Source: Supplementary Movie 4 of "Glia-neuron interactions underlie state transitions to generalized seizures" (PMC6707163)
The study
The authors use drugs that provoke seizures in zebrafish larvae, record calcium signals from many single neurons or glial cells across the living brain, and ask how each network behaves before and during a seizure.

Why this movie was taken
It follows glia in the second of two drug models, pilocarpine (a muscarinic acetylcholine agonist, 60 mM in the water, applied at the start of the recording). The larva is Tg(GFAP:Gal4)nw7; Tg(UAS:GCaMP6s), 5 days old, paralysed and embedded in agarose. The calcium sensor GCaMP6s (green, brighter when calcium rises) is expressed in radial glia, which serve as astrocytes in zebrafish; away from the ventricles, some labelled cells may overlap with neurons. Two-photon imaging, one panel. Glial recordings were made in a single plane at 24 Hz, and pilocarpine recordings lasted 120–240 min; the movie's playback speed, time span and scale are not given, and no clock or scale bar is visible in the frames supplied.

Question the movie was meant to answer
Does calcium in the labelled cells change after pilocarpine, and if so where, when and in what pattern?

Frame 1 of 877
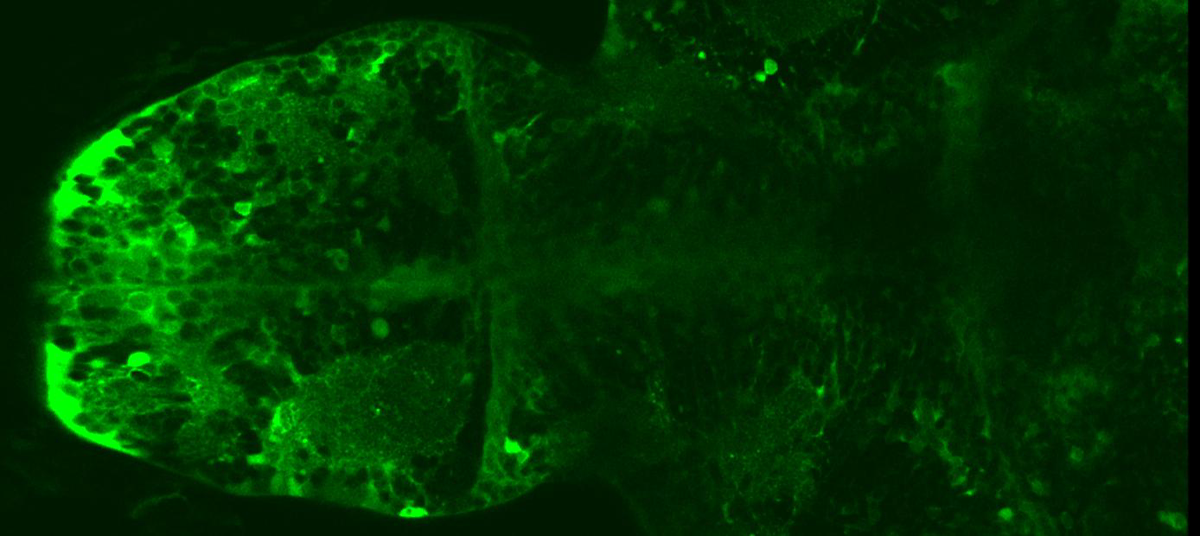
Radial glia in this 5-day-old larva do the work of astrocytes. Their cell bodies typically line the ventricles, and their processes run through the neuropil, where they clear glutamate and potassium released by neurons. Glial calcium can rise through receptor-driven release from internal stores, and gap junctions can help coordinate neighbouring cells. Pilocarpine will drive muscarinic receptors, exciting neurons and possibly glia directly, so a later rise in GCaMP6s would not by itself show which responded first.

The plane appears to cut horizontally through the forebrain, with the olfactory bulbs and telencephalon at the rounded front end, split by the midline. A labelled sheet crosses behind them, probably the glial lining at the telencephalic–diencephalic border, with dimmer diencephalon and midbrain beyond, where fine radial processes are visible.

At the start the signal is patchy rather than brain-wide. It is strongest along the front rim of both olfactory bulbs, while scattered single cells stand out against fine, meshed neuropil. Dark rounded centres with labelled outlines are either nuclei that exclude the sensor or unlabelled neurons wrapped by glia. Sensor expression also sets brightness, so this one frame gives a baseline, not evidence of activity; the saturated rim could hide further rises.

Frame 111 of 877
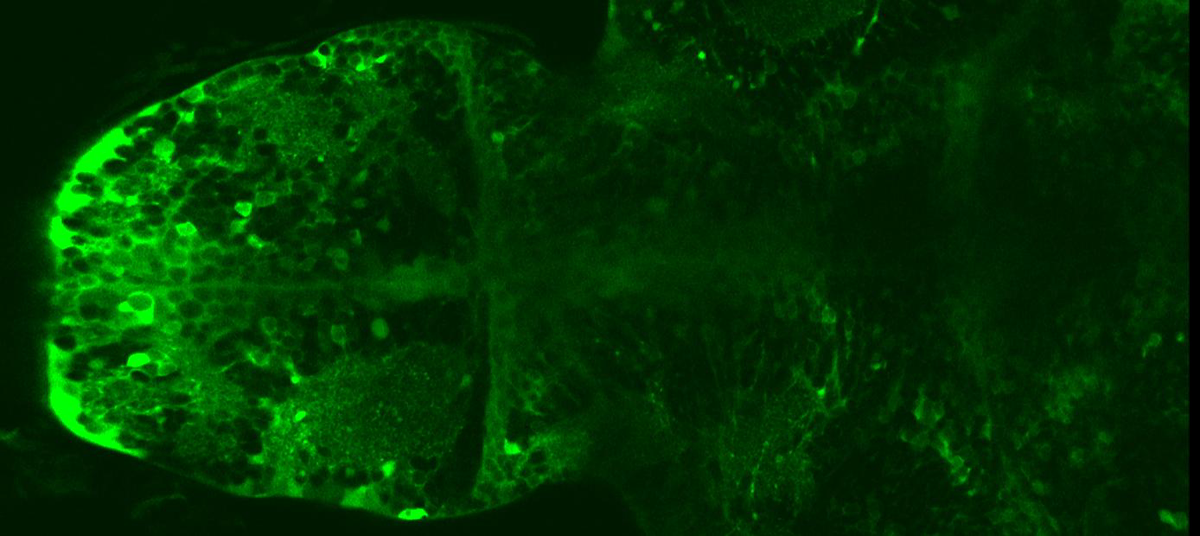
The labelled cells are mostly signalling one by one, each on its own schedule, with no brain-wide calcium rise. In the olfactory bulb, one small cell beside the midline fills with GCaMP6s signal, falls back to a faint outline and refills at least twice more. A cell deeper in the same hemisphere starts bright, fades, and that spot lights up again, while a ring-shaped cell across the midline gains a bright neighbour only late. Cells along the lateral telencephalic edge also take turns. Because these cells rise and fall while their neighbours hold steady, calcium is more likely changing than sensor expression or focus.

The largest event is farther back, at the rear end of the labelled ventricular midline. One cell at the back leads, its neighbours join within about four movie frames, and cells on one flank peak last; the whole group then fades over some thirty frames. This is a short-range, recruited burst, as expected if store release is shared through gap junctions or a released messenger, though staggered input could mimic it. It does not travel on along the midline. Late in the interval, processes on both sides of the diencephalon flash faintly together for a moment, a first hint of bilateral input. Pilocarpine has not yet recruited the network, and some flickering bulb cells may be neurons.

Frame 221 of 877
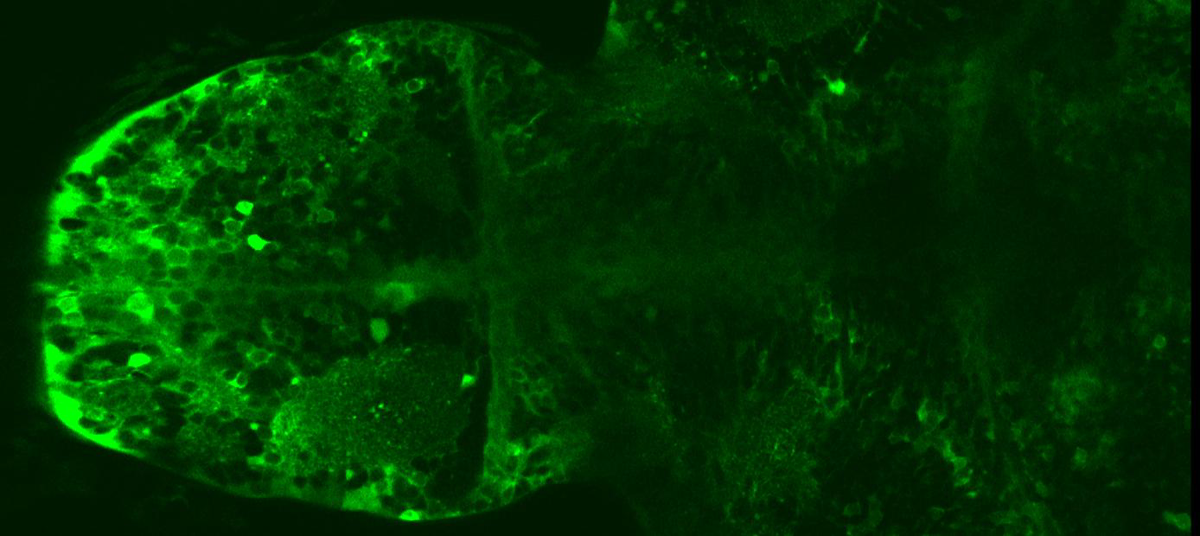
The labelled cells still signal mainly on their own, with no wave or brain-wide rise after pilocarpine. One early change should be read cautiously: a ring-shaped bulb cell dims, others across the midline brighten and bright puncta appear in the telencephalic neuropil all within one step, and this new appearance then persists. The brain probably shifted slightly through the imaging plane, so these are not clear calcium events, and focus deserves more weight than my last note gave it.

Soon after that shift, processes on both sides of the diencephalon brighten together for about one sampled moment, more on one side, and then return. So brief and symmetrical a rise fits shared neuronal input to glial processes; it is weak and recruits nothing obvious elsewhere. Later, where the ring-shaped cell lay, signal slowly returns and fills the profile, while the neighbouring bright cell stays steady. By the end, a small midline group at the back of the telencephalon, one cell at the edge of its neuropil and one lateral midbrain cell have brightened. Their separation suggests independent store release or local input rather than spread through coupled glia. Sustained bright cells could be neurons, or simply cells with high sensor expression.

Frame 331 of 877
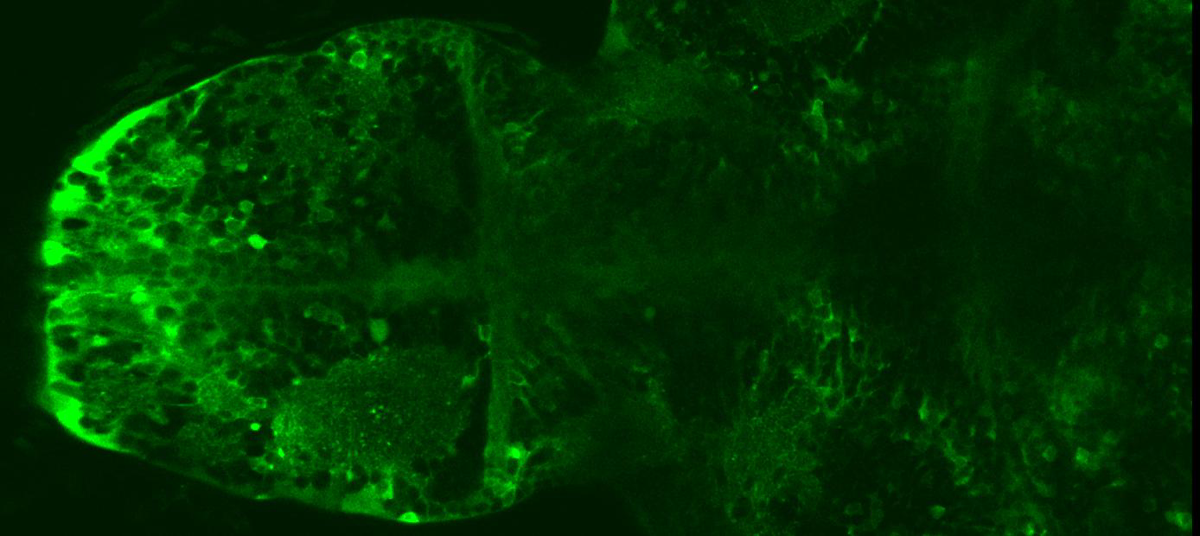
Glial processes on both sides of the diencephalon now flash together, the first clear shared calcium event, although most cells still signal one by one. About a third of the way through the interval, the radial processes converging laterally behind the telencephalic border brighten on both sides at once, by roughly 40 per cent, with cells and processes of the lateral midbrain. They fall back within a couple of movie frames, and weaker flashes follow. The central bulbs rise only slightly and more slowly over the same period, and a line of lateral midbrain cells lights up in the same spell. Simultaneous onset in both halves suits shared neuronal input better than contact-by-contact spread; the ventricular midline barely responds.

Single cells continue alongside. In one bulb, a cell falls to a faint outline, refills, then fades again, while its close neighbour stays bright throughout. Focus drift would probably affect both, so the first cell is likely cycling calcium through repeated release or bursts of input. Across the midline, a ring-shaped cell fills slowly, peaks and declines, while a bright cell nearby is lost on a different schedule; drift may contribute there. Telencephalic neuropil shows no sustained rise, and some cycling bulb cells could be neurons.

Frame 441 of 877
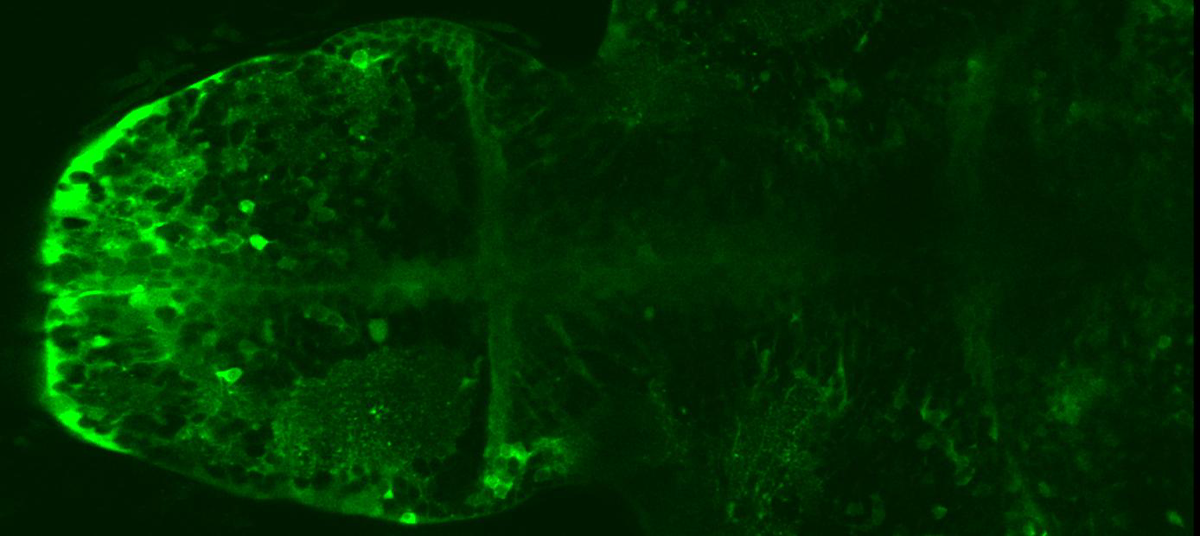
The glia now repeat an ordered, bilateral calcium event: lateral processes first, bulbs next. Early on, the radial processes converging behind the telencephalic border brighten on both sides, with lateral midbrain cells, and are fading two movie frames later, just as many cells and processes around the bulb midline light up. After a lull the same sequence recurs about fifty frames later. The lateral flash is over within a few frames, whereas the bulbs take roughly twenty frames to recover, and the ventricular midline of the midbrain brightens faintly a few frames after each flash. Smaller lateral flashes flank both events.

Repetition of the order on both sides argues against drift, and a nearby bright bulb cell holds steady. Shared neuronal input reaching fine processes first, with slower store release elsewhere, would give this order; in mouse hippocampal astrocytes, calcium often runs from distal processes to the soma, and some events fail to get that far (PMC11089000). Separate populations with different delays remain possible, since nothing can be traced from diencephalon to bulb.

Late in the interval the flashes stop, and the diencephalon and midbrain become dimmer than at the start. A bulb cell with a process appears midway and persists, possibly a neuron. Pilocarpine has still not produced a sustained brain-wide rise.

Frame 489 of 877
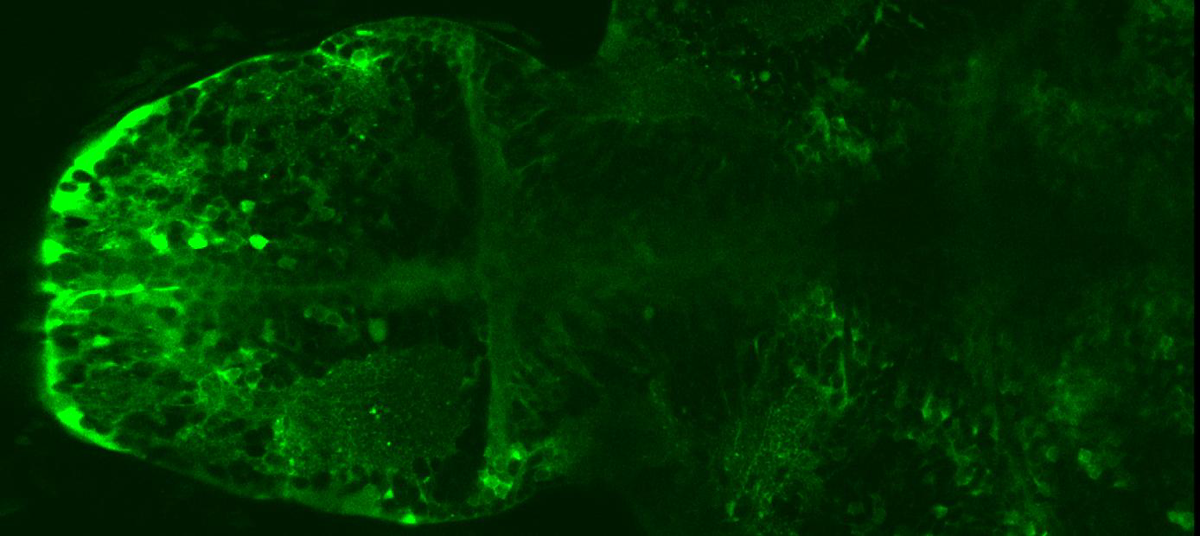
The glia remain in local signalling, but by the end labelled cells in both midbrain halves are brighter at once. One side rises first, in a meshwork near the midline; the other side and more lateral cells follow by the current frame. Their wide separation suits shared neuronal input or common muscarinic drive better than contact-by-contact spread. However, the midline haze and fine process outlines change too, so a shift in focus may contribute.

In the bulb, one cell near the midline fills over the first half and then stays bright beside a steadily bright neighbour, suggesting sustained calcium entry or repeated firing if it is a neuron. Across the midline, the process-bearing cell brightens along its fine process, then fades as faint profiles around it become clearer, so I would no longer call its signal simply persistent. At the lateral telencephalic edge, a process, then a round cell, then a branched patch light up in turn. There is still no brain-wide rise.

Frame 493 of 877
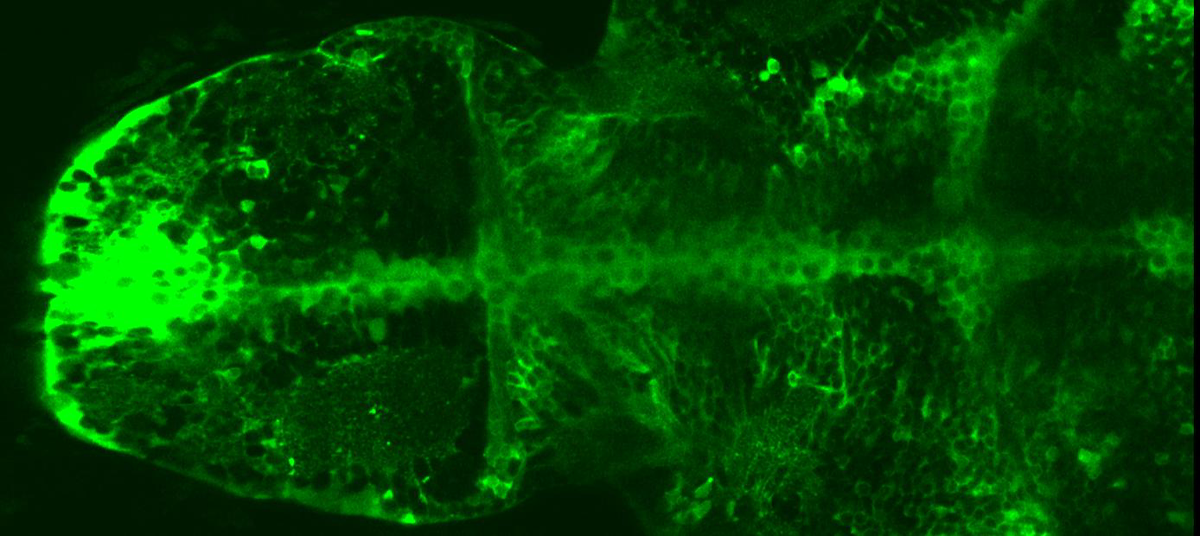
The labelled network now makes its first widespread calcium rise, recruited in order. The bulbs fire around the midline, saturating the sensor, as cell outlines and radial processes brighten in both lateral halves of the diencephalon and midbrain while the midline behind the bulbs stays dark. Next, rounded cells along the ventricular midline, from telencephalon into midbrain, light up together with a transverse band further back, probably ventricular lining, as the lateral diencephalic processes fade. The midline and bulb signals then hold to the current frame.

Stable brain outlines and telencephalic puncta make focus drift an unlikely main cause, though some bulb profiles do shift. The lateral-to-midline order suggests calcium entering radial glia through their processes and reaching the ventricular cell bodies later, aided by store release and gap junctions; two populations with different delays would look similar. Strong neuronal release of glutamate or potassium could be the trigger, but neurons are not separately recorded. Much telencephalic neuropil is not recruited, so the response is extensive but not uniform.

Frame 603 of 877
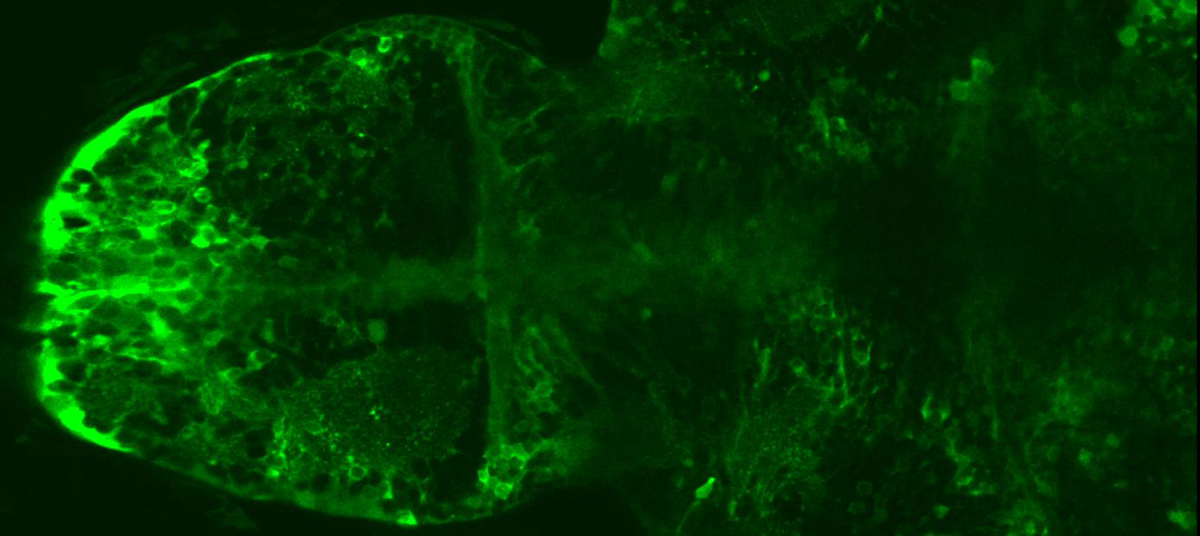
The glia now clear the calcium load from the widespread event, and different parts recover at different speeds. Radial processes and the lateral meshwork of the diencephalon and midbrain dim first, within a few movie frames. The rearmost ventricular midline and the medial part of the transverse band empty next, while midline cells of the telencephalon, diencephalon and midbrain, and one lateral limb of the band, stay bright somewhat longer before fading to haze. The bulbs are slowest: around their midline the saturated mass gradually resolves into separate cells with dark nuclei, leaving a bright midline strip. Telencephalic puncta hold their positions, so focus drift is unlikely to explain the decline.

Thin processes, with more membrane per volume, probably extrude calcium faster than cell bodies, while pumps refill the stores; early bulb decline may be hidden by saturation. If pilocarpine remains in the bath, recovery suggests a self-limiting event, through ended neuronal input, receptor desensitisation or store depletion.

By the end, ring-shaped bulb cells, cells behind the telencephalic border and lateral midbrain meshworks brighten again, and a group at one lateral telencephalic edge starts to fill. Local signalling has resumed, though the posterior midline remains dark.

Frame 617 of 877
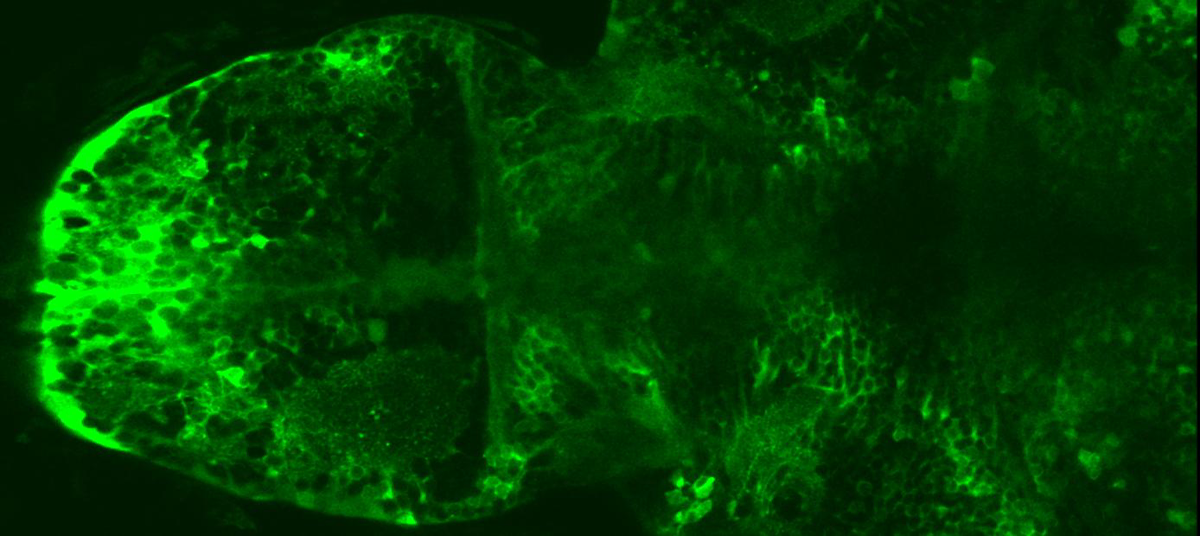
A second widespread calcium rise appears to be starting, after a spell of local signalling. First, the group at one lateral telencephalic edge keeps filling, and one cell at the back of an olfactory bulb and the branched processes beside it brighten and stay bright, while neighbours change little; this could be store release in glia or sustained firing if these are neurons. Then, within the last two movie frames, the bulbs brighten around the midline, and processes and honeycomb-like cell outlines light up in both halves of the diencephalon and the lateral midbrain. Telencephalic puncta hold their places, so drift is an unlikely cause.

The near-simultaneous onset in separate regions favours shared neuronal input over slow cell-to-cell spread from either early site. The posterior ventricular midline remains dark, as in the opening phase of the first event, so the lateral processes again lead. Stores and receptors have evidently recovered enough to respond again. Whether the ventricular cell bodies will follow is not yet visible.

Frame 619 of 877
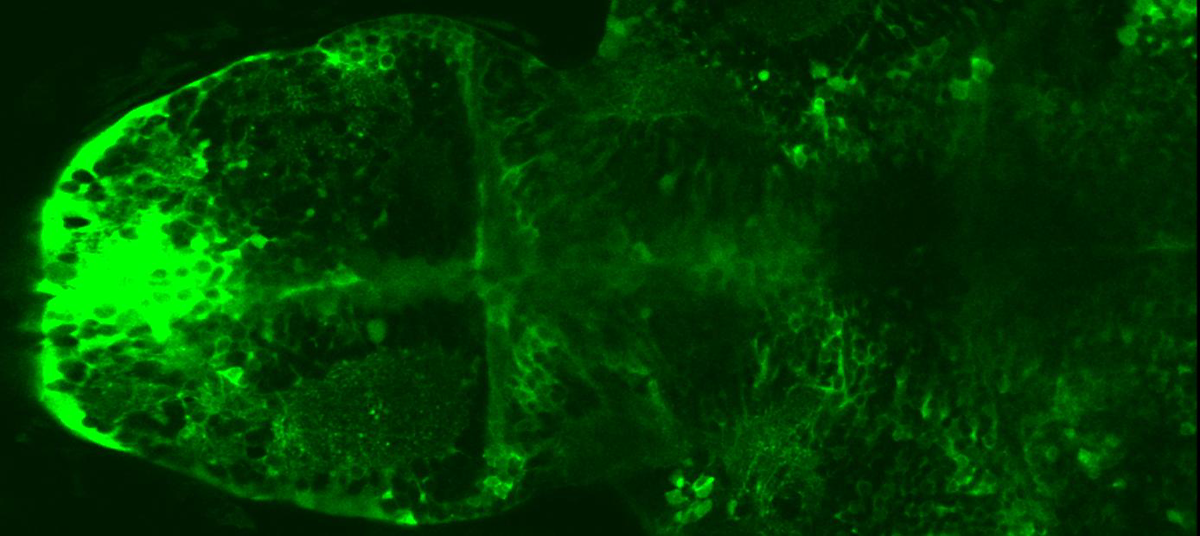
The second widespread calcium rise is now moving inward, and cells along the midline are joining as they did in the first event. Around the bulb midline, the glia load with so much calcium that GCaMP6s saturates and most cell outlines merge. A strip along the telencephalic midline, the middle of the telencephalic–diencephalic border and a hazy midline patch behind it, probably ventricular radial glia, also brighten. Meanwhile the diencephalic processes and lateral midbrain meshworks dim, as do some outer bulb profiles. These opposite changes, with telencephalic puncta and nearby single cells in place, argue against focus drift.

Repetition of the lateral-to-midline order makes chance timing less likely. In other astrocytes, calcium can begin in fine processes and reach the cell body later, through store release; here, separate populations with different delays remain possible, since single processes cannot be traced to their somata. Farther back, the midline is still mostly dark, so recruitment is incomplete.

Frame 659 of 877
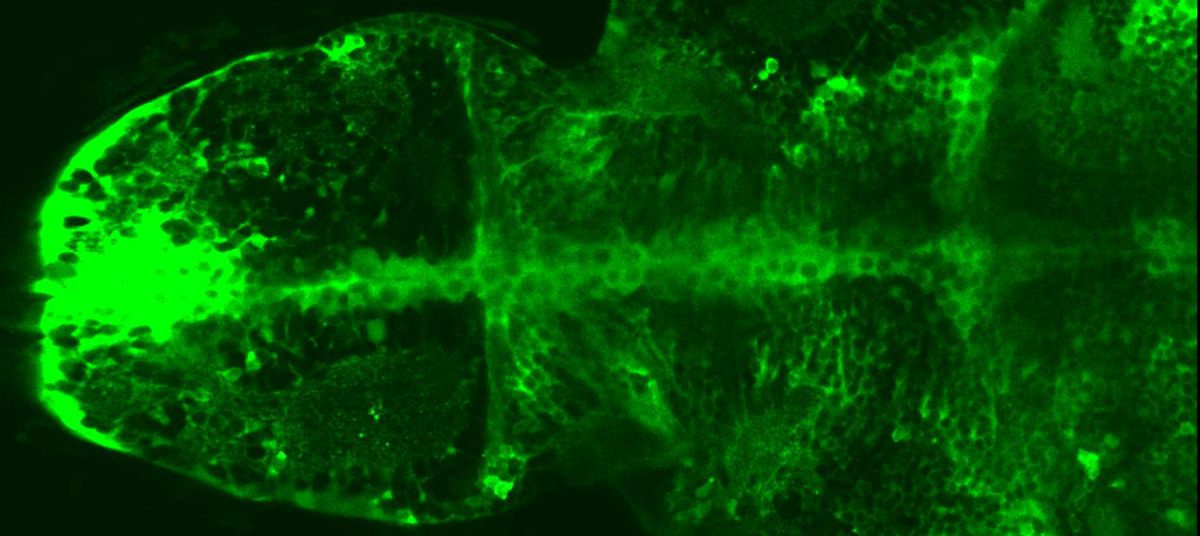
The labelled network finishes a partial second event, recovers, then makes a third and more extensive calcium rise. The midline cells between the telencephalon and midbrain brighten further for a few movie frames, but that haze fades with the posterior midline and transverse band scarcely responding. The bulbs then clear calcium until separate cells with dark nuclei reappear. Meanwhile, the cluster at the lateral telencephalic edge fills, holds and partly fades on its own schedule, showing that local signalling continues.

In the last few movie frames the third event repeats the order of the first. Diencephalic processes and lateral midbrain outlines light up on both sides while the midline is still dim; two frames later they ease as midline cells from telencephalon to midbrain fill and the central bulbs saturate; two frames after that the rearmost midline and transverse band join. Stable telencephalic puncta argue against drift. The lateral lead and the front-to-back recruitment of the midline fit calcium entering processes first and being passed on or released from stores later among ventricular glia, although staggered input could mimic this.

This event follows its predecessor far sooner than the second followed the first, about 40 frames against about 125, if movie frames are evenly spaced. Probably stronger neuronal drive or a lower threshold in coupled glia lets it reach farther. Telencephalic neuropil stays dim.

